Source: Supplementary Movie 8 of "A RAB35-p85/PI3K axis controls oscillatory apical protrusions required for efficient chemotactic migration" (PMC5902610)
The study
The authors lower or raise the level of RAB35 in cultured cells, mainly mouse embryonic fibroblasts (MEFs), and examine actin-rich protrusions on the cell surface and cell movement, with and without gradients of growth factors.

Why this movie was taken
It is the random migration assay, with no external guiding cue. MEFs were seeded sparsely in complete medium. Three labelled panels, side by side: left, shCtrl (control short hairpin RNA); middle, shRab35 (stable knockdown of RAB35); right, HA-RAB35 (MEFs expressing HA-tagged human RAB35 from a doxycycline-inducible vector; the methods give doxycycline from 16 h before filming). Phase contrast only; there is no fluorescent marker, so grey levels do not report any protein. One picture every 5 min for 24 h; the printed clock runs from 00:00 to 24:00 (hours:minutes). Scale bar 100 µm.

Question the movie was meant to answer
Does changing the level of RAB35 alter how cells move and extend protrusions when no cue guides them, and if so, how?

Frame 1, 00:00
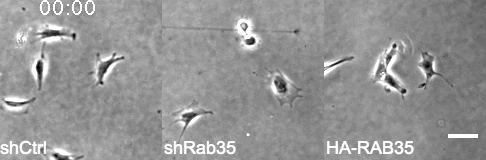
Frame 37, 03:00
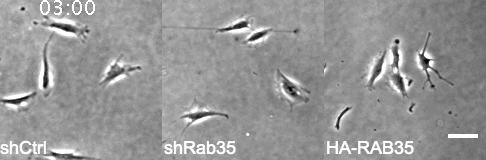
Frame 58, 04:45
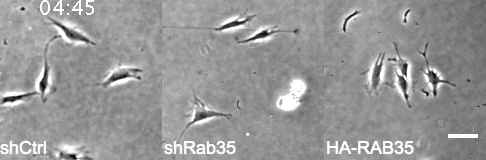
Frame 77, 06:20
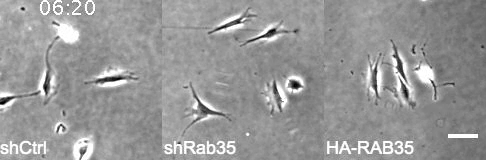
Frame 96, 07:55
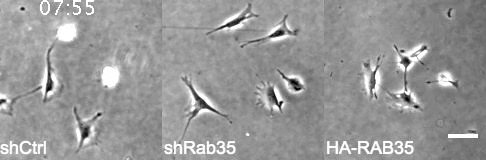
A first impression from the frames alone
Two probable sisters round up again within about 10 min of each other, some 21 h later. Seen: the two rounded, touching cells at 00:00 flatten into neighbouring spindles. Followed through the sheets, they become the triangular cell and the cell that turns compact. These become spherical by 21:10 and 21:20, and both later divide (two bodies by 22:15 and by 23:35). Inference: if the starting pair had just divided, this is one complete cycle of roughly 21 h with nearly matched mitotic entry. Sister cells often inherit similar cycle timing (established). They then spend unequal times in mitosis, about 1 h against about 2 h. So the late end of the knockdown panel's calm may reflect a lineage clock rather than a change in migration, and the two cells are not independent samples.

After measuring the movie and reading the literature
Two probable sister cells divide near-together, as sisters do
Two cells that look newly born at the start of the film both become spheres about 21 hours later, one clearly and one probably dividing, which fits the long-known similarity of sister-cell timing, but their retraction began 105 minutes apart and one pair cannot show a special link.

First, what could not be tested. The division that would make the two cells sisters lies before the first frame, and no movie viewed offers enough sister and random pairs to measure synchrony. This is one pair, so any lineage-clock claim is untested.

What is seen: two small cells lie side by side at the top of the RAB35-knockdown panel and re-spread together, much like daughters whose birth was filmed in the control panel, elsewhere in the knockdown panel and in Movie 7. Dark-body growth is similar, though spacing varies between pairs. Overlap tracking over 289 frames kept both identities (2 of 2; minimum overlap 0.85).

The timing claim needs narrowing. The triangular cell collapses into a sphere in one 5 min step at 21:05. The upper cell starts retracting at 19:20 and is round at 21:05-21:25. 'Within 10 min' describes the end of rounding; its start differs by 105 min. The triangular cell elongates at 21:35-21:45 and shows two bodies by 22:10-22:15. The upper cell elongates at 22:00-22:05, rounds again, and shows two bodies at 23:20-23:35. Division is clear in one cell and probable in the other.

The claim of unequal mitoses, one against two hours, is not secure. Rounded cells are pure white and can hide cleavage. A control cell likewise elongates, looks round again and flattens an hour later. On that inferred reading, the upper cell divided near 22:00, within half an hour of its partner. Brightening alone is not mitosis: another control rounding ended undivided.

Several measurements speak against tight sister timing. The one filmed control pair re-rounded 120 min apart. Of two filmed knockdown daughters, one retracts at 23:25-24:00 while its sister stays flat. HA-RAB35 neighbours of unknown kinship rounded about 40 min apart. Simulated independent cells born together, with 20% spread, fall within 80 min in 17% of cases.

The paper plots velocity and directionality from this assay (Fig. 4c). Text, supplement legends and peer-review passages read do not discuss division. Similar sister cycle lengths are already known (PMC7018508). The residue is modest: if sisters were tracked separately, they were not independent samples. A slower cycle after knockdown is conceivable, but rests on two knockdown lineages against one control lineage in this movie, and HA-RAB35 daughters also seemed undivided after 16 h.

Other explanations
1. Unrelated neighbours that coincide by chance: 20-25%. For: birth not filmed; HA-RAB35 neighbours of unknown kinship round about 40 min apart (frames about 126 and 133-134). Against: newborn-like pair.
2. Identity swap: under 3%. Against: overlap never below 0.85.
3. A's long bright phase is a real mitotic delay, for example RAB35-linked: about 15%. For: brightening from 19:20, bodies only at 23:20-23:35. Against: rounding without division occurs in shCtrl (frames 227-232); A elongates at 22:00-22:05 and flattens about 70 min later, as in filmed divisions (shRab35 52 to 64-68; shCtrl 270 to 282).
4. A's event is not a completed division (one cell re-spreading as two lobes): about 15%. For: saturation, no furrow seen. Against: two dark bodies with a thin link at 282-289.
5. Field-wide shock or focus jump: under 3%. Against: neighbours unchanged at frames 253-255.

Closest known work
PMC7018508 (opened at passages), nearest: lineage trees of human cancer and mouse embryonic stem cells; states that sister cycle lengths are similar across many cell types and warns of censoring bias in short films. Same: sister similarity. Differs: many pairs, no MEFs, no RAB35. Left as new here: nothing established; only one MEF pair under RAB35 knockdown.
PMC6299096 (abstract only): similar sister fates and correlated intermitotic times, colon cancer cells.
PMC9822260 (abstract only): models of interdivision-time correlations.
PMC6303304 (abstract only): sister-cell cycle correlations in non-adherent cells.
PMC5077699 (abstract only): mitosis is short and uncorrelated with cycle length.
PMC12395799, PMC5331220 (abstracts only): RAB35 in abscission, not sister timing.

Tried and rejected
Bright-blob tracking as an automatic mitosis counter: too many false tracks from halos, merged cells and transient rounding. Rounding alone as mitosis: a shCtrl cell rounded at frame 227 and re-spread undivided. First visible pair of bodies as A's cleavage time: late marker, saturation hides cleavage. Movies 7 and 9 as sister-pair controls: no usable pair in what was viewed. Chance figures are simulations with assumed spreads, not measured MEF values.

